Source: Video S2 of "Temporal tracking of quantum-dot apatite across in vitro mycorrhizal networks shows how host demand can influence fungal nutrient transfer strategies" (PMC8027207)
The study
The authors tag apatite, a mineral form of phosphorus, with fluorescent quantum dots (QDs) and follow it through networks of the arbuscular mycorrhizal fungus Rhizophagus irregularis (strain A5) grown in Petri dishes with transformed carrot root organ cultures.

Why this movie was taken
The inside of living hyphae was filmed in cultures with and without added QD-apatite to look for differences that would indicate uptake. This is the culture without QD-apatite. Single panel, bright-field only, inverted microscope, 100x oil objective, plate opened and placed face down. The original is grayscale; the purple-to-orange colours are a lookup table (mpl-plasma) applied to brightness, not fluorescence, and no marker is present. The network was about 45 days old when half the plates received QD-apatite, and filming was 7 days later. Recorded at 100 frames per second for about 1 min; the printed clock (min:sec) runs from 00:00 to 00:57, so distinct frames in this file are about 0.2 s apart. Scale bar 10 µm.

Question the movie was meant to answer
What do the contents of the hyphae look like, and how do they behave over time, when no QD-apatite has been given?

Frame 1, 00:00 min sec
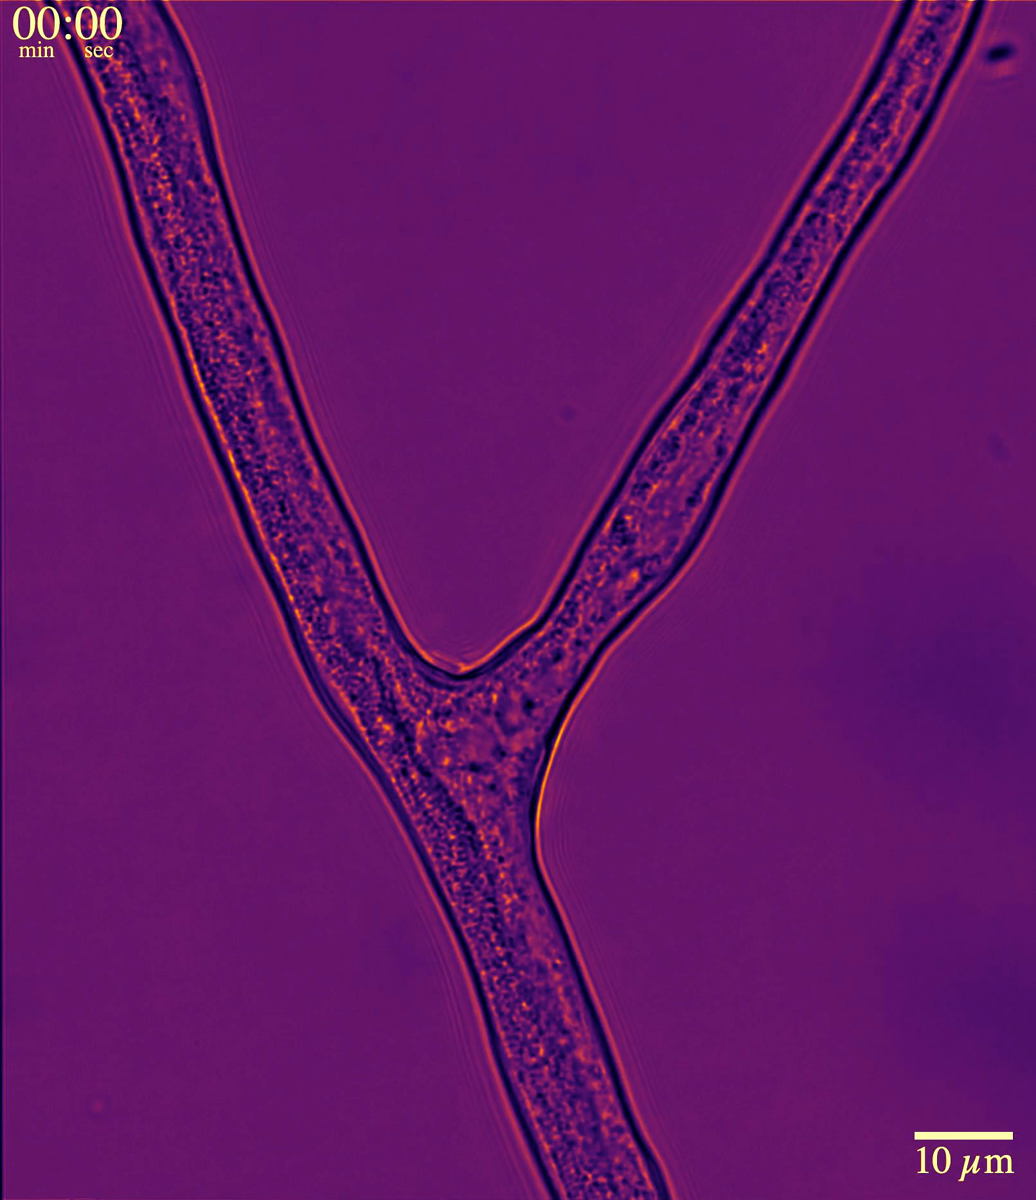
This is a living junction in the extraradical network of *Rhizophagus irregularis*, where two branches and a common trunk share one cytoplasm. Arbuscular mycorrhizal hyphae are typically coenocytic: many nuclei occupy largely undivided tubes, and no cross-wall is visible here at the fork. In other work, the fungus takes up phosphate, stores it as polyphosphate in vacuoles and carries it toward the root, while lipid and sugar made from the host's carbon supply the mycelium. Streaming, usually in both directions at once within one hypha (PMC11882455), moves this cargo, probably through cytoskeletal motors combined with pressure-driven flow. The study asks whether taking up QD-tagged apatite changes the hyphal contents; this culture received none, so it gives the baseline.

The hyphae look intact and full of cytoplasm. The walls are smooth and continuous, about 10 µm apart in the trunk and left branch and 6.5–8 µm in the right, which is widest in a swelling near the fork. Fine granules, probably lipid droplets, small vacuoles and mitochondria seen by refractive index alone, pack the left branch and continue down the same side of the trunk. The fork and right branch hold clearer patches, possibly vacuoles, with scattered larger dark bodies. This uneven packing suggests separate lanes of traffic, but a single frame cannot show flow or its direction.

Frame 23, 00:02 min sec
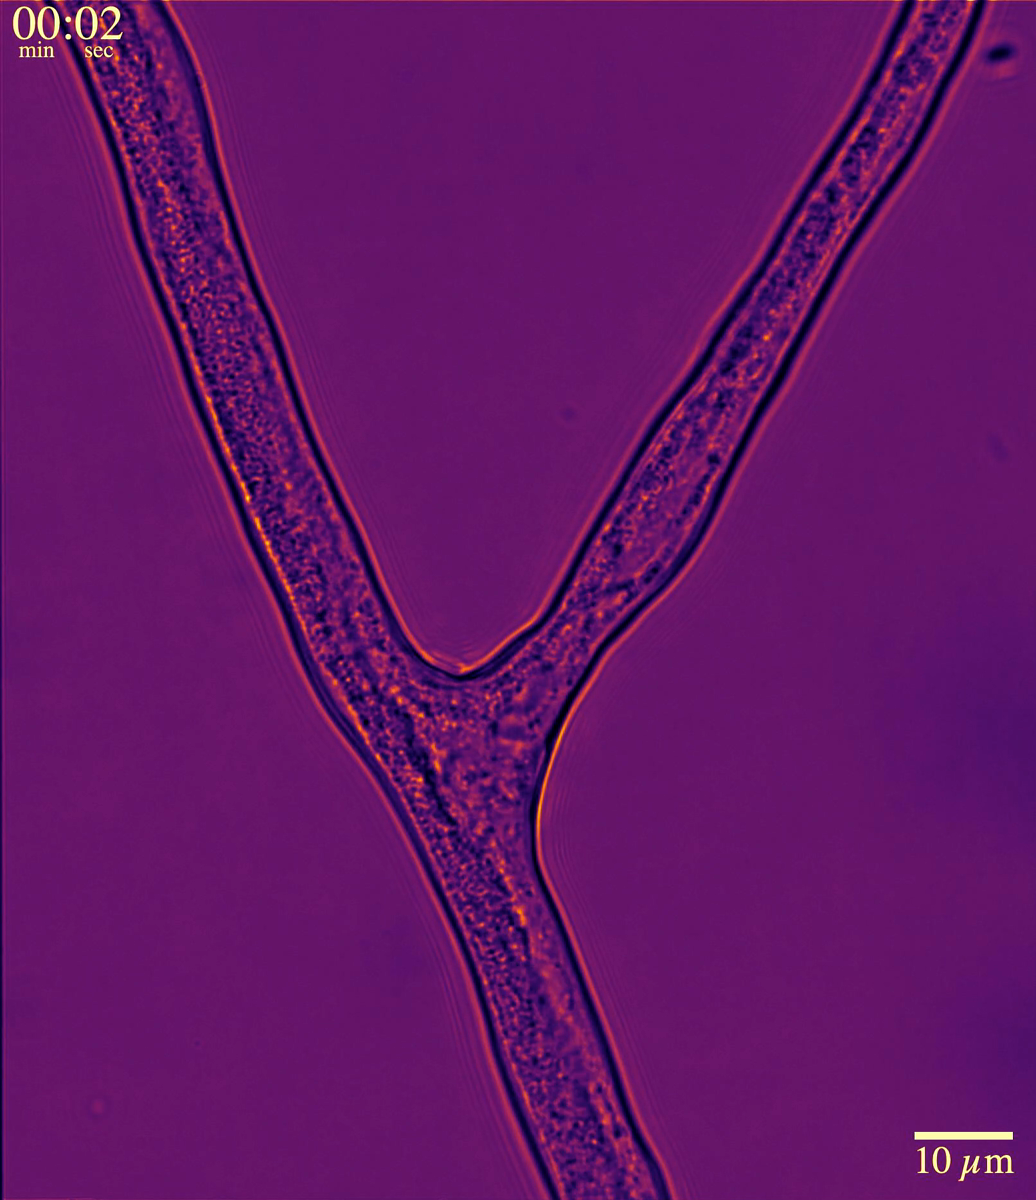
The hypha's cytoplasm is streaming through the junction, and the stream divides at the crotch. Granules in the left branch move toward the fork at about 3.4 µm/s. Those nearer the outer wall continue into the trunk at about 3.3 µm/s, while those along the inner side turn beneath the crotch and run up the inner side of the right branch, away from the fork, at about 3 µm/s. The walls keep their position, so this is not stage movement, and transport this directed is not Brownian jitter. Motors, pressure-driven flow or both could drive it.

The right branch carries opposing traffic. On its outer side the contents creep toward the fork at about 0.8 µm/s, and the clear, lens-shaped region in the swelling shifts with them by nearly 2 µm. Antiparallel streams within one hypha are usual in *R. irregularis* A5 networks (PMC11882455).

The fork's centre barely moves, and the dark seam lies where the packed lane slides past it. The lens could be a large vacuole or a pocket of organelle-poor cytoplasm; bright-field cannot identify it.

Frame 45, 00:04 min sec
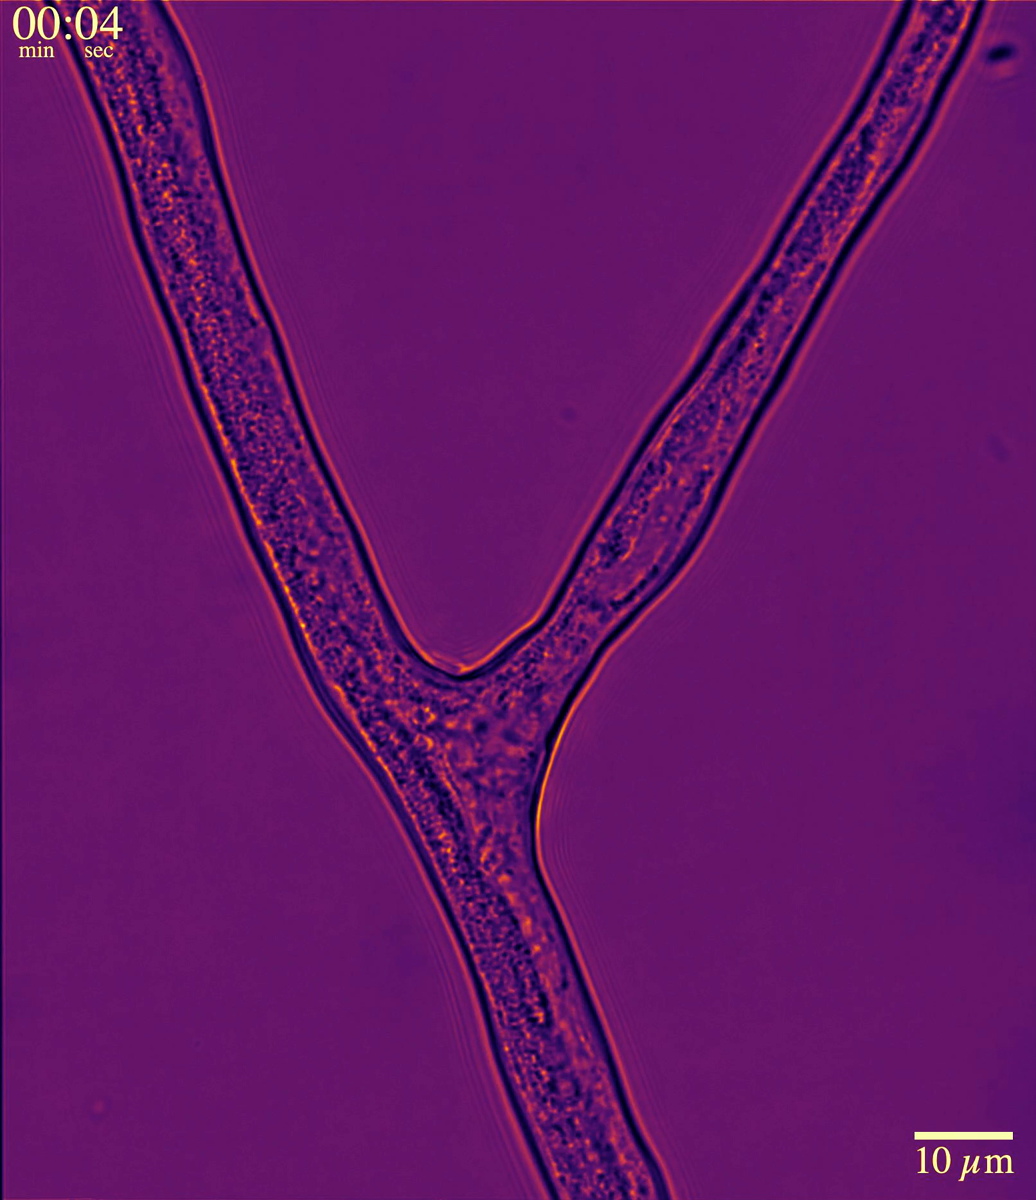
The streams keep their directions, and the cargo carried up the right branch changes in kind. Two seconds ago its upper part held coarse dark bodies with gaps between them; now a finer, more closely packed column of granules fills much of the same stretch. The inner lane still runs away from the fork at about 3 µm/s, so roughly 6 µm of its content has passed in that time. Organelles therefore travel in uneven batches rather than as a uniform suspension, so a single snapshot of a hypha poorly represents its contents, which matters when comparing plates with and without QD-apatite.

The clear lens keeps creeping toward the fork at about 0.6 µm/s while granules stream past its inner flank the other way. The trunk also carries some return traffic: while the packed lane leaves the fork, a small dark body on the opposite side of the trunk runs about 25 µm toward the fork at roughly 7 µm/s. That is faster than the packed lane, so this body is not simply dragged by it; motor transport or a separate stream could carry it. The seam beside the packed lane has become more diffuse, but the speed difference across it remains.

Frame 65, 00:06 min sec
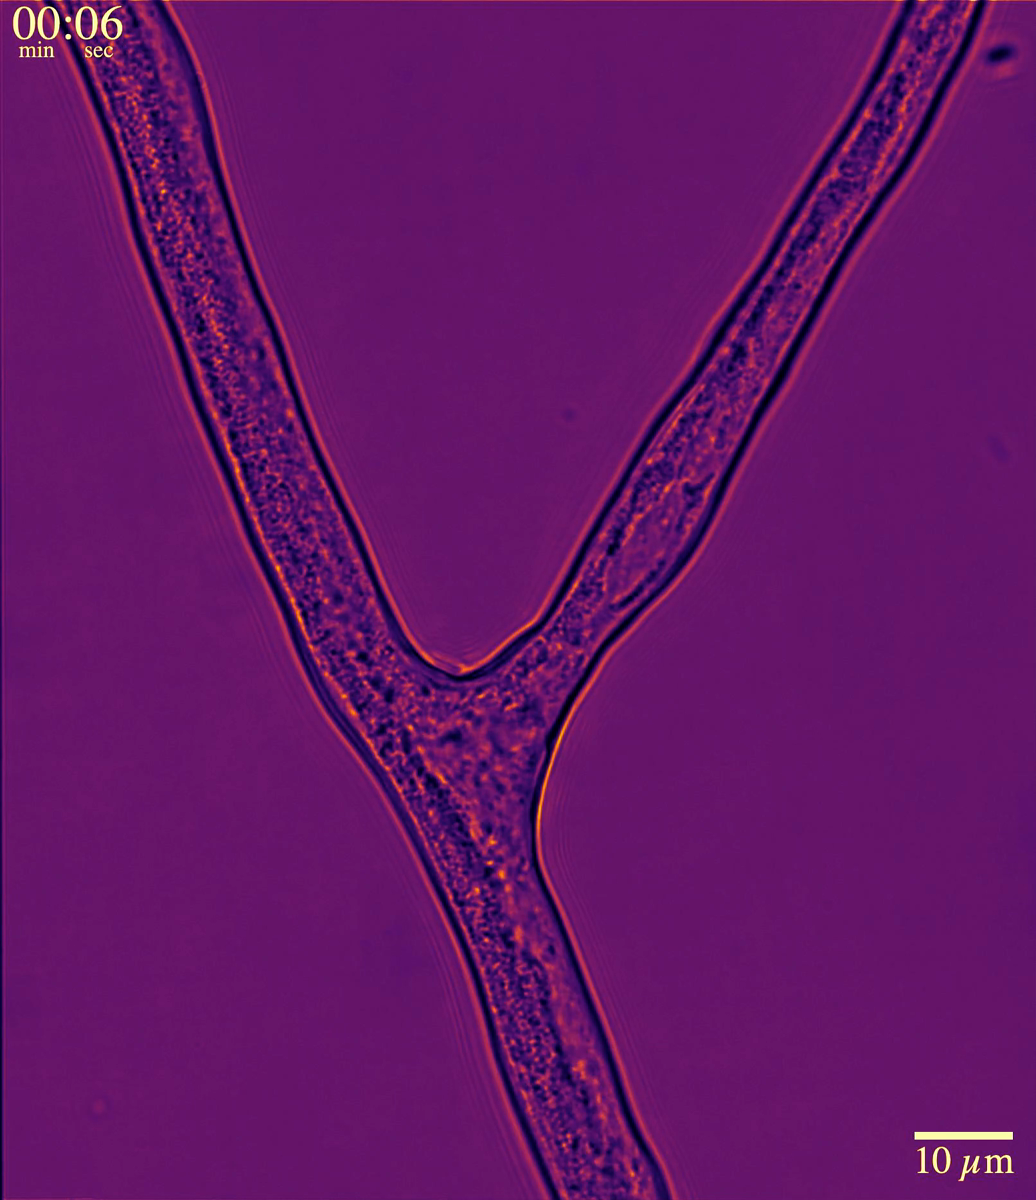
The cytoplasm is still streaming, and the left branch now also delivers its load in uneven batches. Its lower end and the entrance to the fork, filled mostly with fine granules two seconds ago, now contain several coarse dark bodies, carried toward the fork at about 3.3 µm/s. Coarse bodies are again scattered along the right branch. Mixed organelle traffic therefore occurs in both branches without any QD-apatite, so dark inclusions alone would not indicate its uptake. Lipid droplets or dense vacuoles are plausible identities.

The fine granules that curve beneath the crotch are passing from the left branch into the right. They enter along its inner side and leave the fork at about 3 µm/s, so the left branch supplies both other arms instead of only the trunk. The dark seam beside the packed lane has sharpened again, which suggests that its contrast depends on passing cargo while the boundary between fast and slow cytoplasm remains. The clear lens and the dark rim on its outer flank creep toward the fork by about 1 µm, so neither is firmly anchored.

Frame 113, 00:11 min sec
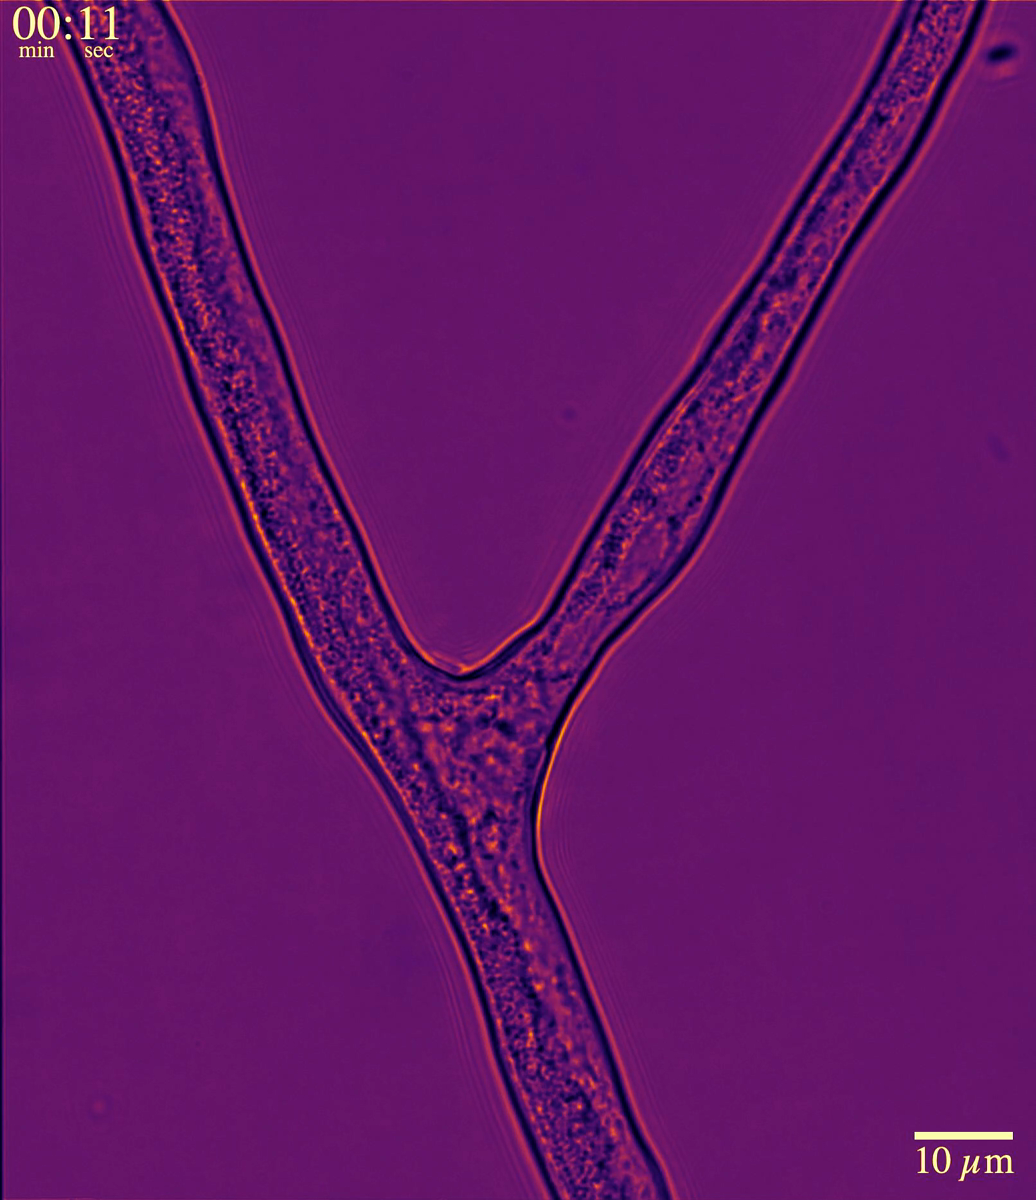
The cytoplasm keeps streaming in all three arms, but the centre of the fork turns over much more slowly. For roughly the last three seconds a coarse dark body stays near the same spot on the right-branch side of the fork, while fine granules in the neighbouring packed lane pass at about 3.3 µm/s. The core drifts by less than 0.5 µm/s, as expected where the stream divides and leaves a nearly stagnant pocket between the lane into the trunk and the lane into the right branch. The granules beneath the crotch keep supplying the second of these. The dark seam wavers but survives along the edge of the packed lane.

The lens in the right branch drifts another 2–3 µm toward the fork. It now looks smaller and less sharply bounded, its outer dark rim is broken up, and coarse bodies crowd its inner flank. A vacuole changing shape would fit, as would a mobile pocket of organelle-poor cytoplasm between organelles that creep along with it. The inner stream beside it still runs away from the fork at about 3 µm/s, so opposing flows share this branch.

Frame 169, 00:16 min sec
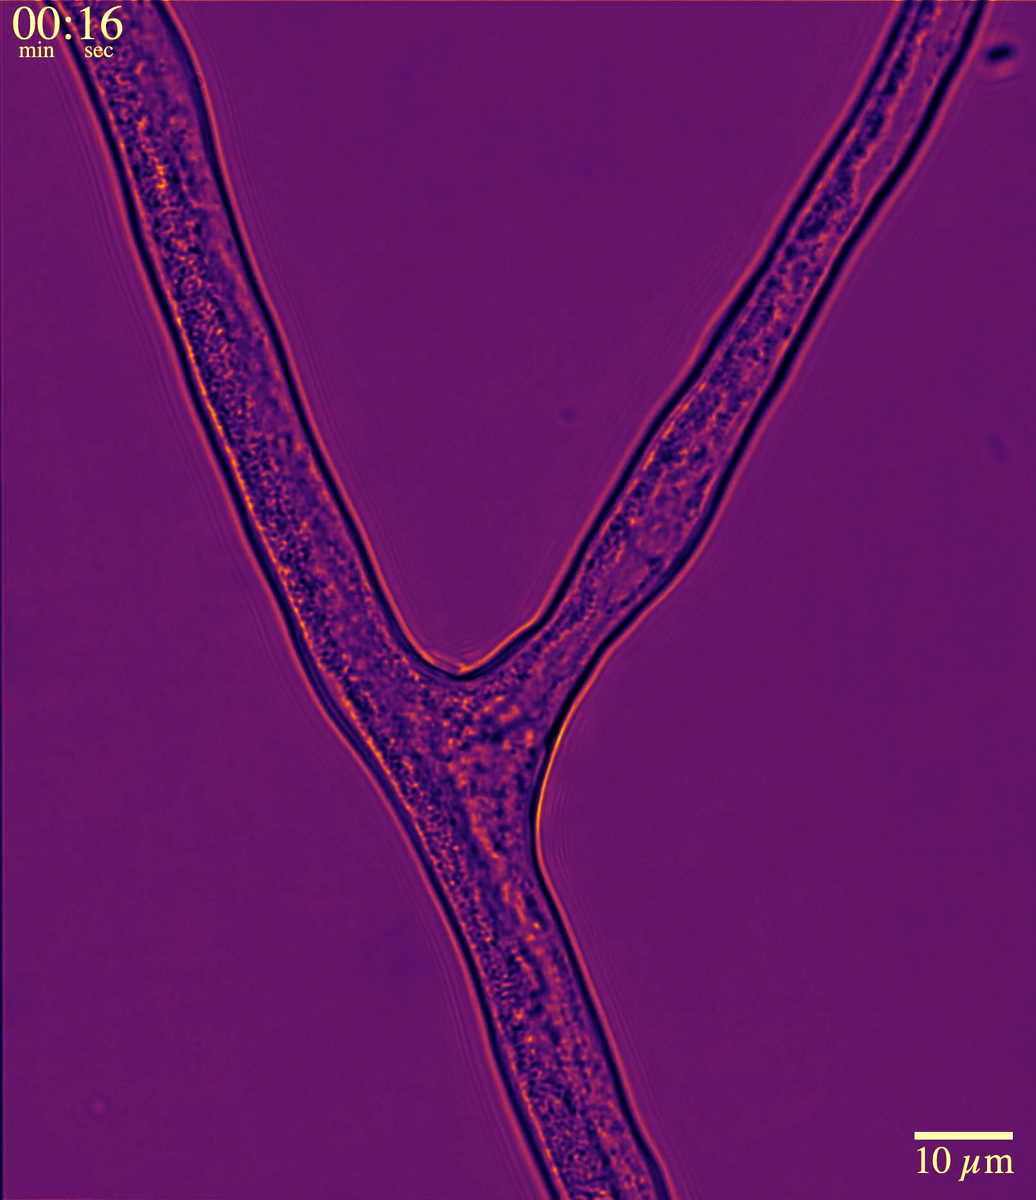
The right branch now shows its two opposing lanes plainly. Coarse dark bodies form a column along the inner side and move away from the fork at about 3.1 µm/s, while a clearer strip by the outer wall in the upper part, where granules filled most of the width five seconds ago, creeps the other way at about 0.6 µm/s. The strip enters from farther up the branch, behind a looser group of organelles, so this is the arrival of differently packed cytoplasm rather than sorting on the spot.

The trunk's return traffic appears to turn around near the fork. On its right-branch side a small dark body runs about 12 µm toward the fork at 5–6 µm/s, and a similar body then leaves at about 2.6 µm/s. If it is the same one, it probably crossed into the outgoing stream.

The dark seam has largely dissolved, yet the speed step between the packed lane and the fork's core is unchanged, so the seam is a passing alignment of cargo on a lasting boundary. The lens is again easy to see but has drifted a few micrometres nearer the fork, which fits a mobile vacuole or a pocket of organelle-poor cytoplasm.

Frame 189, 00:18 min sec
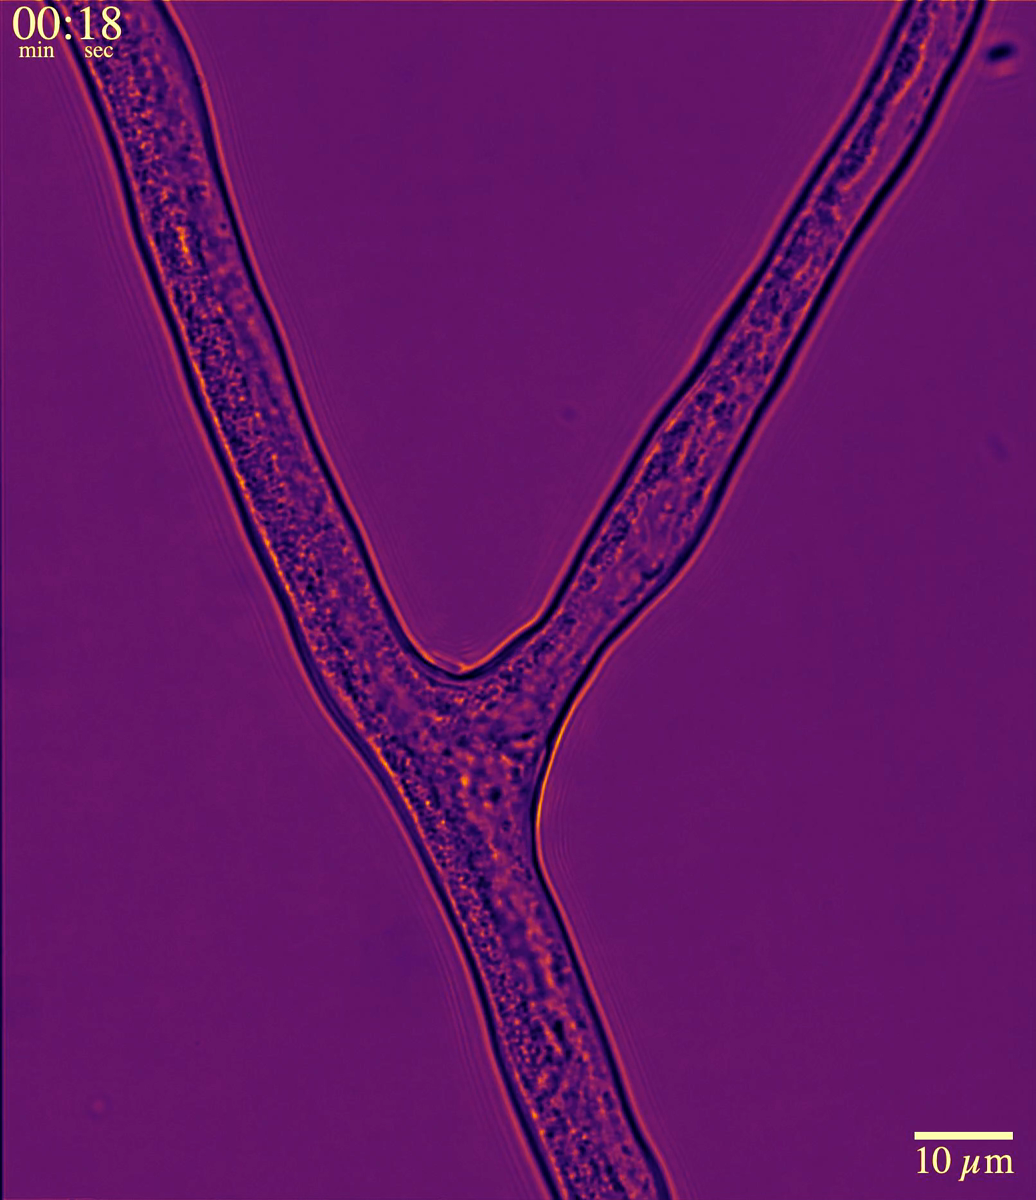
The left branch's delivery toward the fork can now be followed on a single body. A compact, highly refractile cluster in its packed lane advances steadily by about 7 µm in roughly two seconds, while the walls stay fixed. That is about 3.5 µm/s, close to the 3.6–3.7 µm/s of the surrounding granules and well within the range reported for *R. irregularis*, whose streams can transiently reach 20 µm/s (PMC11882455). The cluster keeps pace with its neighbours and stays together, so the lane moves as a whole, by motors, bulk flow or both. The clearer strip beside it goes mostly the same way, although some small bodies near the inner wall slip in the opposite direction.

In the right branch, coarse dark bodies gather into an elongated clump on the inner side as that lane carries them away from the fork at about 3.4 µm/s. The clear outer strip persists and creeps toward the fork at 0.8–1 µm/s. The lens's edges blur again as it nears the lower end of the swelling. Fine granules fill the outer-wall lane into the trunk at 3.6–3.7 µm/s, so the left-branch stream does continue there.

